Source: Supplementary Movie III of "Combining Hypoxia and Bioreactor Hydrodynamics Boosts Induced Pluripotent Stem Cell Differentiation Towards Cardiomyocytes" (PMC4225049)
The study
The authors grow murine iPSCs as floating aggregates in stirred tank or WAVE (rocking bag) bioreactors, and test how dissolved oxygen and the type of agitation affect cardiac differentiation.

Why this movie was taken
It is part of the characterisation of the final cells. The line is the transgenic αPIG-iPS line, in which the cardiac-specific α-MHC promoter drives eGFP and puromycin resistance. Cells came from WAVE cultures (4% oxygen; puromycin selection from day 9 to day 11). Aggregates were then trypsinised to single cells and replated as a 2D layer on coated plates. The file shows brightfield (grey) at the start and eGFP fluorescence (green, reports α-MHC promoter activity) at the end, one after the other, not side by side. No drug is mentioned. Magnification 200X; no scale bar or clock; frame interval and time after plating are not given.

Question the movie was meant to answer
Do the replated cells show any movement, how is it distributed across the layer and over time, and which cells carry eGFP?

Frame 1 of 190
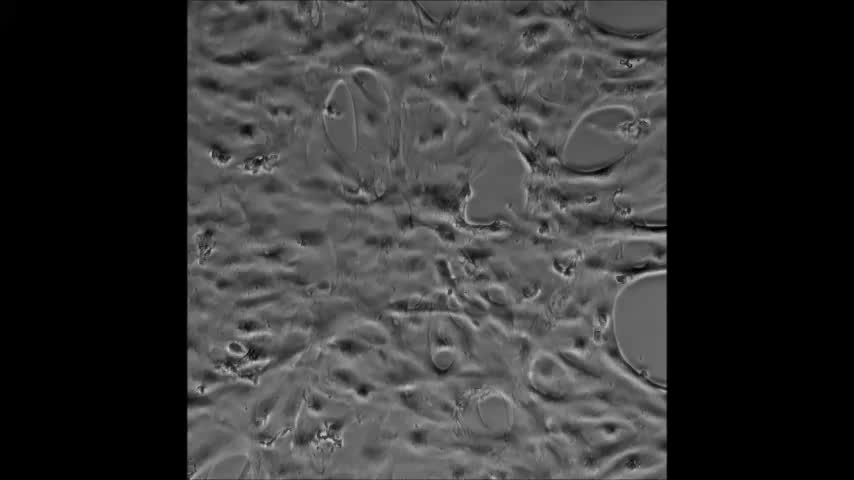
These mouse iPSC-derived cells have reattached after trypsinisation and knitted themselves into a nearly continuous sheet. Flattened, elongated cells lie against one another, many roughly parallel, and the layer is interrupted by cell-free openings. The smooth, arched margins of several openings suggest that the bordering cells are under tension, probably from actomyosin pulling between adhesions. Small refractile clumps on the sheet are probably dead or poorly attached cells, perhaps left from selection or dissociation.

Puromycin should have enriched for cells with an active α-MHC promoter, but brightfield contrast cannot show which cells are cardiomyocytes, and non-myocytes may have survived. In immature cardiomyocytes generally, spontaneous depolarisation opens L-type calcium channels, calcium entry triggers further release from the sarcoplasmic reticulum, and calcium binding to troponin lets myosin shorten the sarcomeres. Calcium removal then relaxes the cell. Gap junctions can carry the excitation to neighbours, so a connected sheet can beat together, while gaps or poorly coupled cells can delay or block spread.

The movie asks whether that machinery and coupling survived replating: twitches that recur and return to rest would indicate beating, and their timing across the sheet would test coordination. This single frame establishes attachment and contact but not contraction; the later eGFP view will report α-MHC promoter activity.

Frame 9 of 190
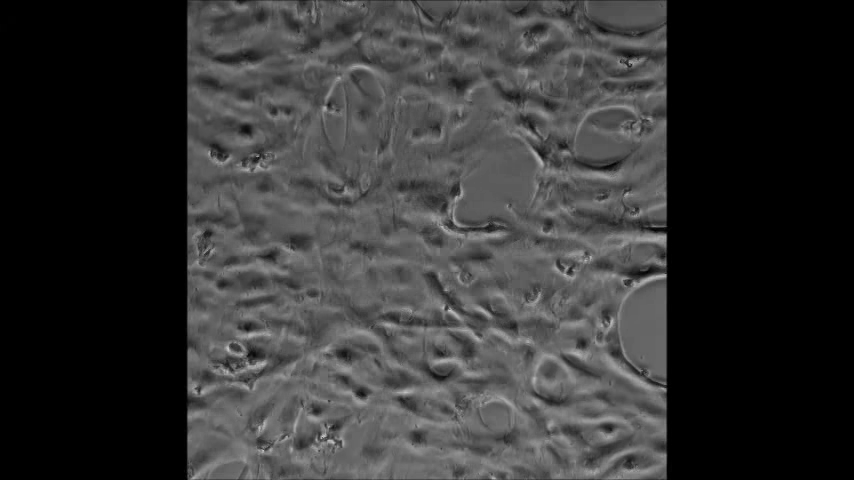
The sheet has just contracted: after staying nearly still through frame 8, it deforms abruptly at frame 9. Cells on either side of the central opening pull apart and widen it, the left margin moving about one and a half times as far as the right, while the oval and lens-shaped openings beside it are squeezed narrower. The tissue is drawn outward in several directions, including along a diagonal strand toward the lower-left corner; only the far left margin and the lowest edge stay almost fixed. Opposed displacements rule out stage drift, and cell migration would not normally be this sudden.

Calcium-triggered sarcomere shortening in cardiomyocytes is the likely cause, with junctions carrying the force. The flank between the still far-left cells and the central opening shortens by roughly 10%, while the bridge of cells just below the opening is stretched by about as much. The cells that move most are therefore probably being pulled; in human iPSC-cardiomyocyte sheets, too, the centre may be passively stretched (PMC7511828). Pictures change only every two or three frames, so any spread of activation within one step is hidden. Relaxation has not yet appeared, so this is one probable twitch, not yet a rhythm.

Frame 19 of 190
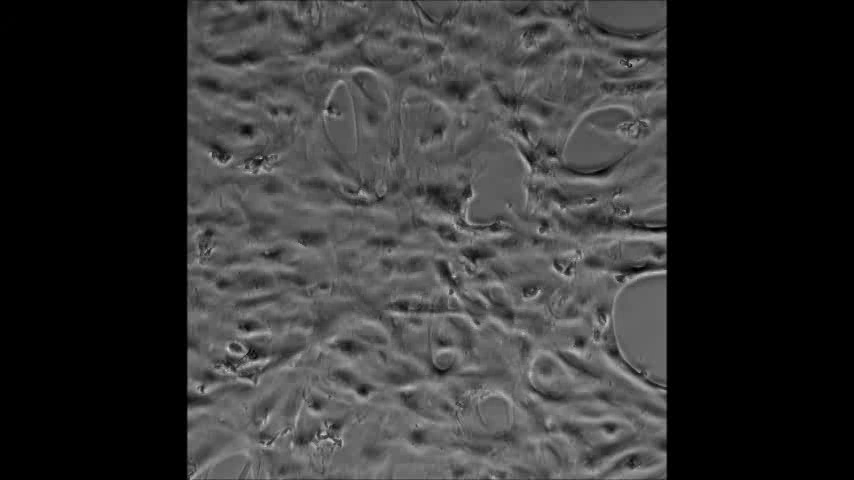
The sheet reverses the earlier deformation, so the movement is a there-and-back twitch rather than migration. The displaced state is held through frame 11. At frame 12 the cells between the two openings have lost about two-thirds of their displacement, and the tissue around the lens-shaped opening and the lower-left strand has recovered by at least as much, while cells immediately left of and below the central opening are still almost fully displaced. Those return at frame 15, and the layer is close to its old shape by frame 17 and stays there. The far left margin hardly moves, so its cells may be quiescent or firmly anchored.

The outer tissue thus recovers before the most displaced tissue beside the opening. If this is relaxation, calcium is probably being pumped back into the sarcoplasmic reticulum and extruded, letting stretched neighbours recoil. The order could reflect differences in activation time, calcium removal or stiffness; relaxation is uneven in human iPSC-cardiomyocyte sheets as well (PMC7511828). One reversal does not yet establish a rhythm.

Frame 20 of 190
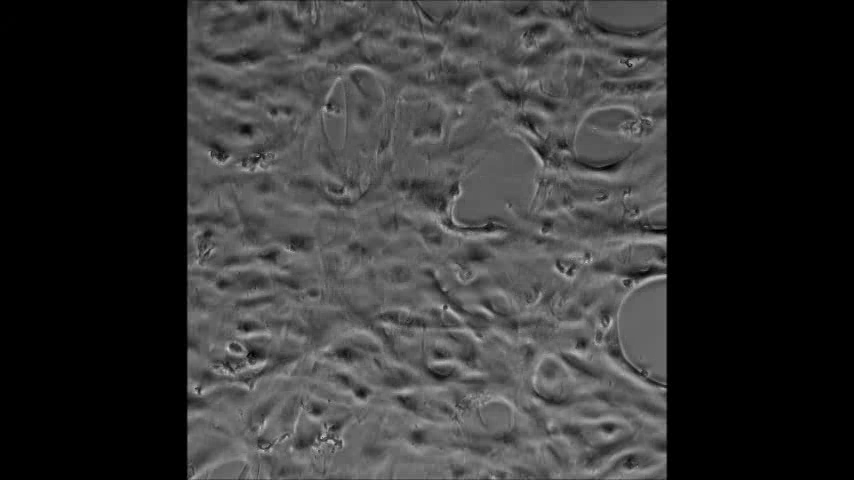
The sheet contracts again at frame 20, repeating the frame 9 deformation almost exactly. In one picture step, cells left of the central opening move left and those on its right move right, widening it and squeezing the oval and lens-shaped openings. Cells below shift down, and the diagonal strand is again drawn toward the lower-left corner, while the far left margin stays nearly fixed. The same pattern 11 frames later indicates recurrent beating, though a single interval cannot show regularity.

The onset completes within one picture step, whereas the return after frame 11 took two or three. This favours widening as contraction and the narrower opening as rest: calcium release can activate sarcomeres quickly, whereas calcium removal and recoil generally take longer.

Onset looks synchronous at this sampling, fitting gap-junction coupling. The left flank shortens again while the cells just below the opening are stretched, so the flank probably pulls and the central tissue is towed, though brightfield cannot prove which cells generate force.

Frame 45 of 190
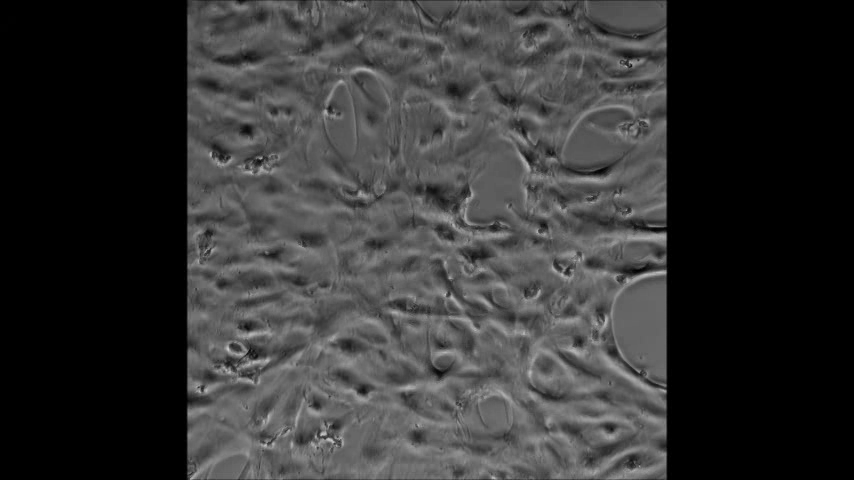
The sheet relaxes from the frame 20 contraction and then beats once more. At frame 22 the cells between the two openings have recovered most of their displacement, while those left of and below the central opening lag until frame 25. The layer rests until frame 34, is pulled apart again at frame 35, is already recovering at frame 37 and is nearly back at frame 40. At frame 45 the central opening is narrow.

Frame 37 resembles frame 22, with the left side still displaced and the right largely recovered, so the same uneven relaxation recurs. Fixed differences in calcium removal, stiffness or activation timing could explain this.

After both beats the tissue left of the opening recoils past its resting place, by about a fifth of the beat's displacement, around frames 27 and 42, then creeps back over the next two pictures. Inertia is negligible at this scale, so neighbours toward the opening probably hold force slightly longer.

The new onset follows the last by 15 frames rather than 11, suggesting variable pacing. Spontaneous depolarisation in immature cardiomyocytes can be irregular, though uneven frame timing remains possible. The rounded profile below the centre flattens with each beat and then rounds up, suggesting that the surrounding layer deforms it.

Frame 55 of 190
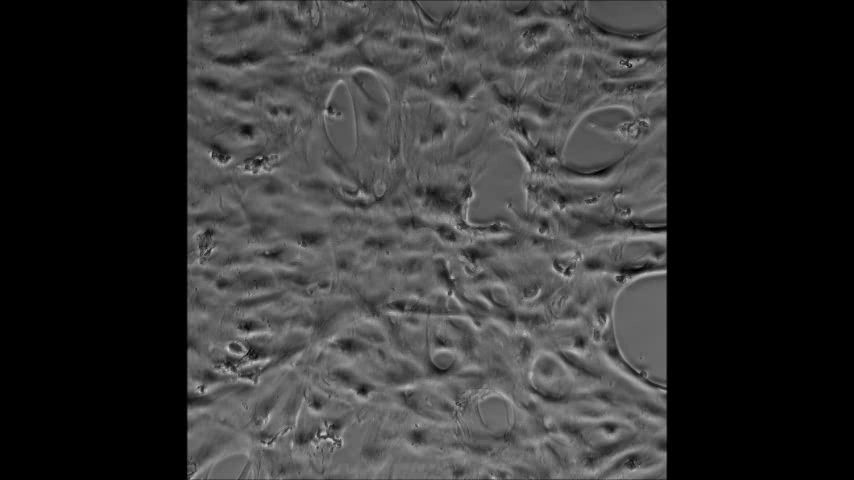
The sheet rests throughout this interval. The only change is a small settling among cells left of and below the central opening: around frames 45–48 the rounded profile flattens a little, by less than a third of its change during a beat, and by frame 50 it has largely returned. The cells then hold nearly steady through frame 55, and the two upper openings barely change.

A shift of similar size in the same cells followed the frame 20 beat, around frames 30–33, as the left side crept back from its recoil. So this is probably the slow end of relaxation, with stretched junctions and anchors settling, rather than a separate local twitch. A very weak beat confined to a few myocytes cannot be excluded, but nothing here requires one.

With no full beat between frames 35 and 55, the pause already exceeds the earlier 11- and 15-frame intervals. That adds to the case for irregular pacing, provided frame timing is even. The return to the same narrow-opening shape again supports it as the resting state.

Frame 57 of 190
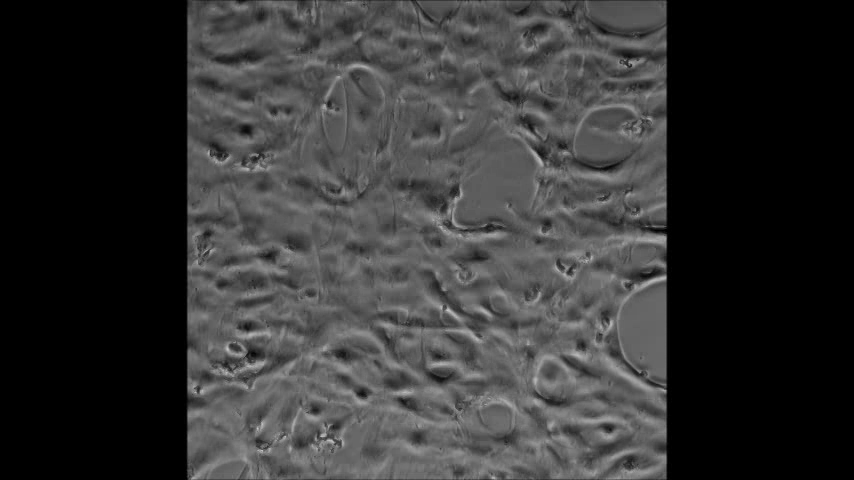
The sheet fires another full beat after its long pause. The cells hold still through frame 56, then at frame 57 those flanking the central opening pull apart and widen it, while the oval opening is squeezed and the rounded profile below flattens. The lower-left strand is drawn toward its corner again, and the far left margin again barely moves. This repeats the frame 9, 20 and 35 pattern, so the contracting cells and their anchors probably form a stable mechanical layout.

Onset within one picture step fits electrical coupling. Human iPSC-cardiomyocyte sheets conduct at roughly 0.2 metres per second when paced (PMC7511828), so excitation would cross a field this small within milliseconds; younger, patchier mouse sheets may be slower, but conduction is still probably too fast to resolve here.

This onset comes 22 frames after the last, against 11 and then 15. The intervals may be lengthening as pacemaker activity slows, but three intervals cannot separate a trend from irregularity or uneven frame timing.

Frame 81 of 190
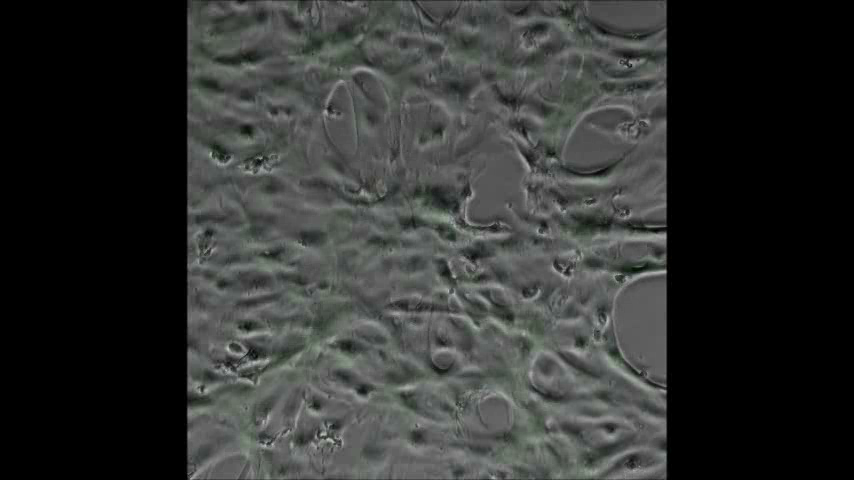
The sheet relaxes, beats once more and relaxes again. After frame 57, cells right of the central opening have recoiled by frame 60 and those left of and below it by about frame 62. At frame 72 the opening widens again, 15 frames after the last onset. The right side is then already fully displaced while the left is still moving; at frame 75 the left reaches its maximum as the right begins to return, and at frame 77 the right is back while the cells left of and below the opening lag.

The right side therefore leads in contraction as well as in recovery. Slower calcium removal on the left would delay only the recovery, so earlier activation or faster force build-up on the right is a better explanation, though stiffness may add. The shorter interval weakens my suggestion of progressive slowing; variable pacing fits better, if frame timing is even.

By frame 81, eGFP fades in over the resting sheet as the movie switches views, so this is not the promoter turning on. The signal forms patchy bands between the openings and through the lower layer, suggesting α-MHC-active cells in several regions, including some that barely moved. Those may be anchored or weakly contractile, but the blended views make cell-by-cell assignment unsafe.

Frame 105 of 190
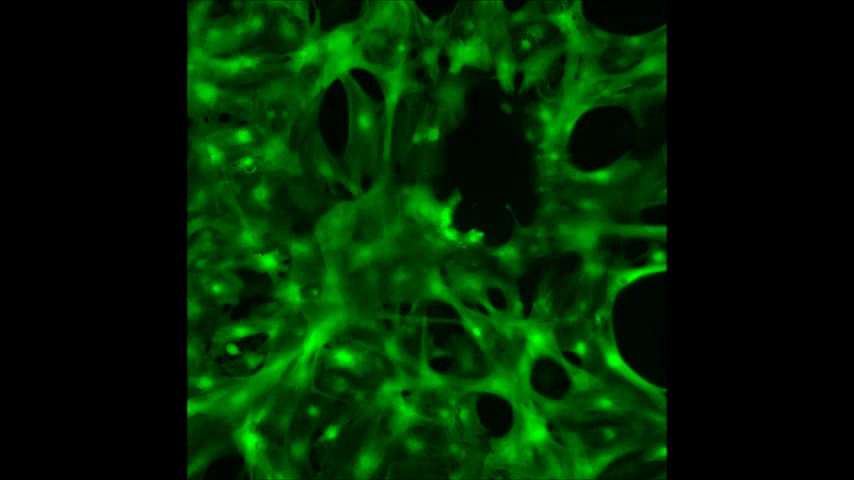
The sheet beats again while the view changes. At frame 82, ten frames after the last onset, the tissue right of the central opening has reached about 90% of its usual displacement and the left only about half; the left catches up by frame 85, and the opening has narrowed by frame 87. The right side again leads. Meanwhile the overlaid eGFP tissue is still at rest at frames 85–86, so the two views are separate recordings and their timing cannot be matched.

The eGFP tissue itself is partly displaced at frame 94 and close to rest by frame 104, catching part of a beat. With brightfield gone, eGFP lies above background over roughly 85% of the field, and most of the rest is openings, as expected after puromycin selection; a similarly selected mouse line was over 95% positive (PMC4445302). Positive cells form strands that bridge and encircle the openings, a plausible path for force and excitation. Many lie along the far left margin, so the stillness there is not simply absence of cardiac cells.

Some areas that held cells in brightfield, including parts flanking and below the central opening, are dim, suggesting very thin or α-MHC-low cells. The rounded profile that flattened with beats is dark, so it is probably a small gap rather than a cell.

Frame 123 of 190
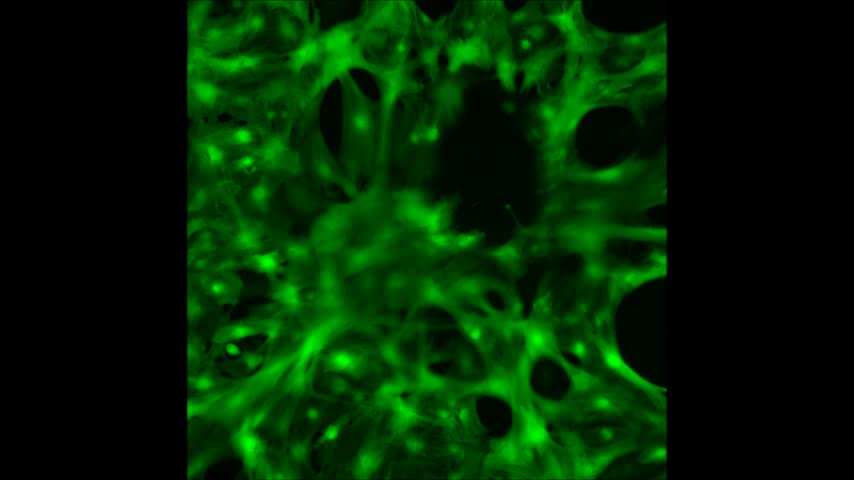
The layer keeps beating in the eGFP view, so α-MHC-active cells can now be seen inside the moving tissue. At frame 109 the positive band between the central opening and its oval neighbour has moved right and the bright patch on the opposite margin has moved left by nearly the same amount; both are mostly back at frame 114. A second contraction appears at frame 119 and is unchanged through frame 123. Here the left margin has moved about twice as far as the right, and the lens-shaped opening narrows in the same step.

In brightfield the right side rose and recovered first. So frame 109 may show a beat near its start or peak, and frame 119 a later phase, with the right already recoiling. Detail in the central tissue stays sharp at 109 but blurs at 119, as expected if cells were moving during the second exposure, though a focus shift could do the same.

The left flank that shortened in brightfield is eGFP-positive, which fits myocytes pulling there. Positive cells at the far left margin stay nearly still, so promoter activity alone does not predict movement. The pictures change only every five frames here, so the ten-frame spacing of the two beats is not a rate.

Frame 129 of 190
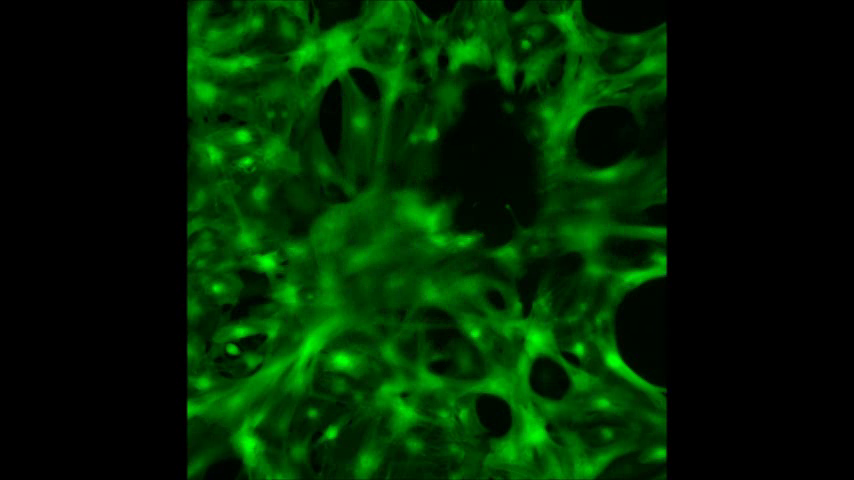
The α-MHC-active layer completes one beat, returns and contracts again. At frame 124 the displaced tissue moves most of the way back: the band right of the central opening moves left, the bright patch on the opposite margin moves right, and the lens-shaped opening widens. This view holds through frame 128. At frame 129 both margins pull apart again and the lens-shaped opening narrows, in almost the same shape as at frame 123.

This onset follows the last by ten frames, but each picture is held for five, so the spacing may partly reflect sampling. The return also appears as one step, unlike the staggered relaxation in brightfield; with sampling this coarse I would not infer faster calcium removal. As at frame 119, the left margin has moved more than twice as far as the right, so the right side has probably begun to recoil while the left is still held.

Central cells blur in this contraction and the last, but stayed sharp in the frame 109 one. Blur therefore marks cells moving during the exposure or leaving focus, rather than contraction itself. Left-margin positive cells still barely move.

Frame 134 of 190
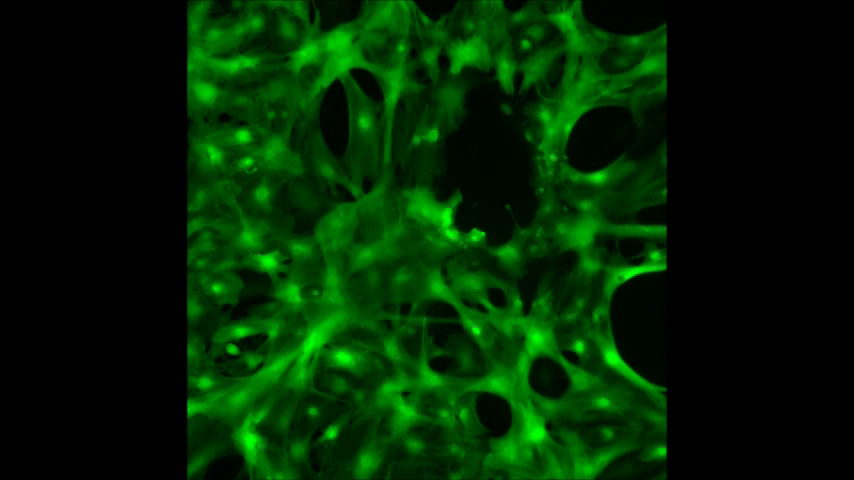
The α-MHC-active layer shows its contracted shape through frame 133, then relaxes in one step at frame 134, more fully than at frame 124. The band right of the central opening moves back left and the oval opening regains its broad, tilted shape. The patch on the opposite margin moves back right, and the lens-shaped opening widens. Small slits also reopen among the eGFP-positive strands below the centre, suggesting local compression during contraction. Left-margin positive cells again barely move.

Calcium removal and elastic recoil of stretched junctions and anchors probably restore this shape. The near-identical images from 129 to 133 are one held exposure rather than a sustained contraction, since steps fell at 109, 114, 119, 124 and 129 as well. Beat intervals in this view are therefore not reliable: intermediate phases, or whole beats, could be missed.

At rest, sharp eGFP-bright puncta appear along the opening's margins, perhaps blebs or vesicles on stressed edge cells, previously blurred by motion or defocus.

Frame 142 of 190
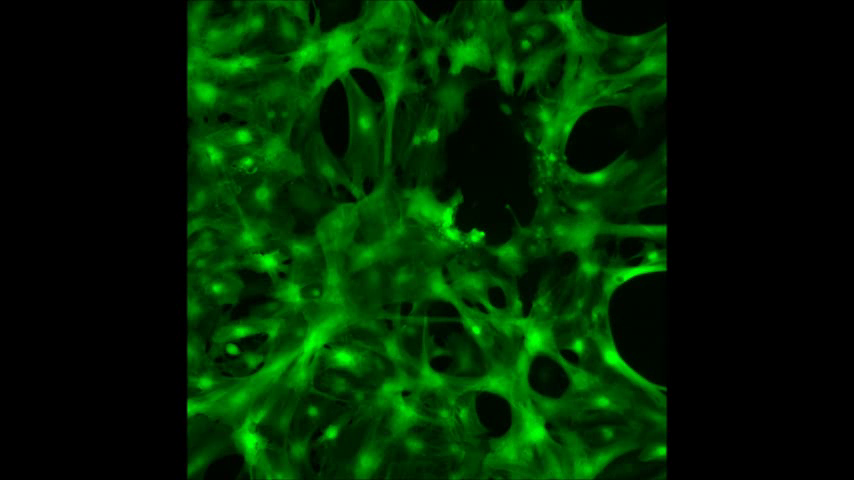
The α-MHC-active layer rests between beats. The central, oval and lens-shaped openings keep their relaxed outlines from frame 134 through 142, so no full contraction is visible.

The one change that persists is small and comes at frame 139. Tissue right of the central opening, including the near margin of the large right-hand opening, shifts slightly left, and tissue on the opposite side shifts slightly right, each by a tenth to a fifth of its beat displacement or less. Both sides thus close in a little further on the central opening and hold that position through frame 142. Since both moved outward in earlier contractions, this is probably the last part of relaxation, with calcium falling and stretched cells recoiling.

This hints that relaxation has a slow tail here as in brightfield, despite the apparent single step at frame 134. Steps at frames 124, 129, 134 and now 139 also support held exposures, so this rest may rest on only two samples, and its length is uncertain.

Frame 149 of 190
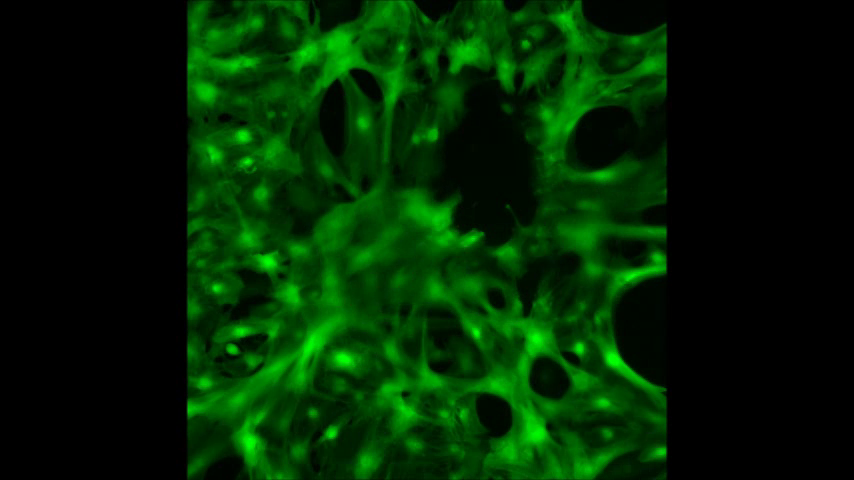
The α-MHC-active layer leaves rest, but only partly. At frame 144 the patch on the left margin of the central opening and the tissue beside it move left by about half of a full beat's displacement, and the cells around the oval and large right-hand openings shift right. At frame 149 the pull weakens rather than deepens: the left margin has returned part of the way, the right band stays where it was, and only the lens-shaped opening narrows slightly as the central tissue blurs. The far left margin again barely moves.

These two views match frames 94 and 99 closely, and not just in kind: the displacements agree across the tissue. A new beat would not be expected to repeat so exactly, so the fluorescence clip is probably being replayed, and these frames add no second observation. Each may catch an early or late phase of a beat, or a weak one. With a five-frame hold between them they do not establish an order of activation across the sheet.

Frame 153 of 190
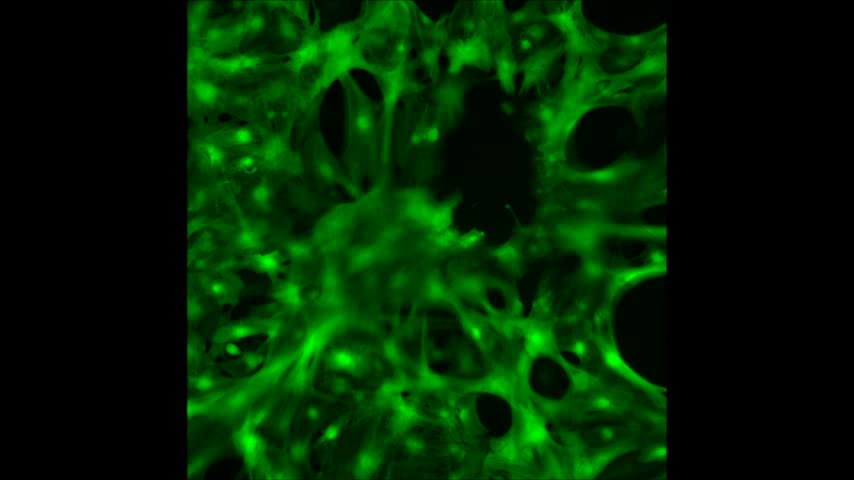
The α-MHC-active layer shows no further movement: from frame 149 through 153 it keeps the same partly displaced shape, with the oval opening still broad and tilted and the lens-shaped opening a little narrow. This is one held exposure, the same one already shown at frames 99–103, and not a sustained contraction. Beating cardiomyocytes normally start relaxing as soon as calcium is pumped back into the sarcoplasmic reticulum, and this sheet began recovering within a few frames of each beat in brightfield. The interval therefore says nothing about how long the cells hold force.

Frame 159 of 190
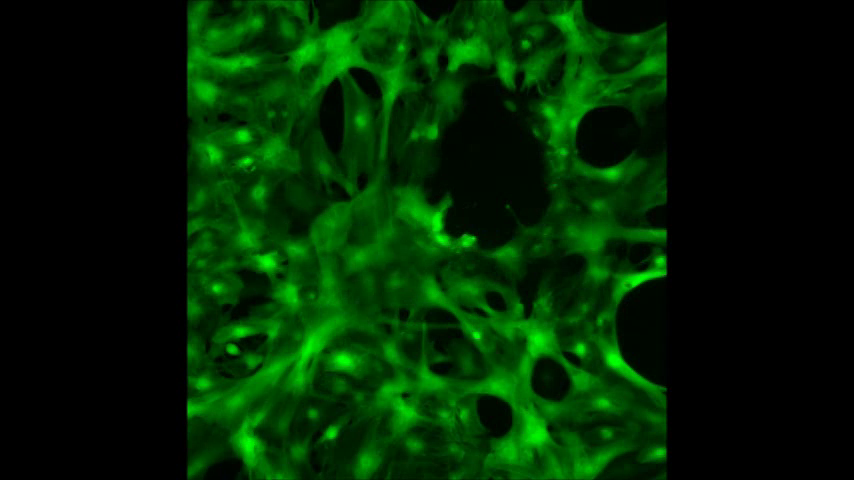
The α-MHC-active layer appears to rest and then contract, but both views are repeats. Frame 154 returns to the near-rest shape of frame 104, and at frame 159 the eGFP-positive band right of the central opening moves right, squeezing the oval opening, while the opposite margin moves left, exactly as at frame 109. The replay begun at frame 144 continues, so this is the same beat seen again.

The second look helps to read its phase. The two margins have moved by nearly equal amounts and the tissue is sharp, whereas at frames 119 and 129 the right side had given up part of its displacement and the centre was blurred. Brightfield showed the right side leading, so this view probably lies near the start or peak of contraction, when shortening had almost stopped and cells moved little during the exposure. Far-left cells barely move, as before.

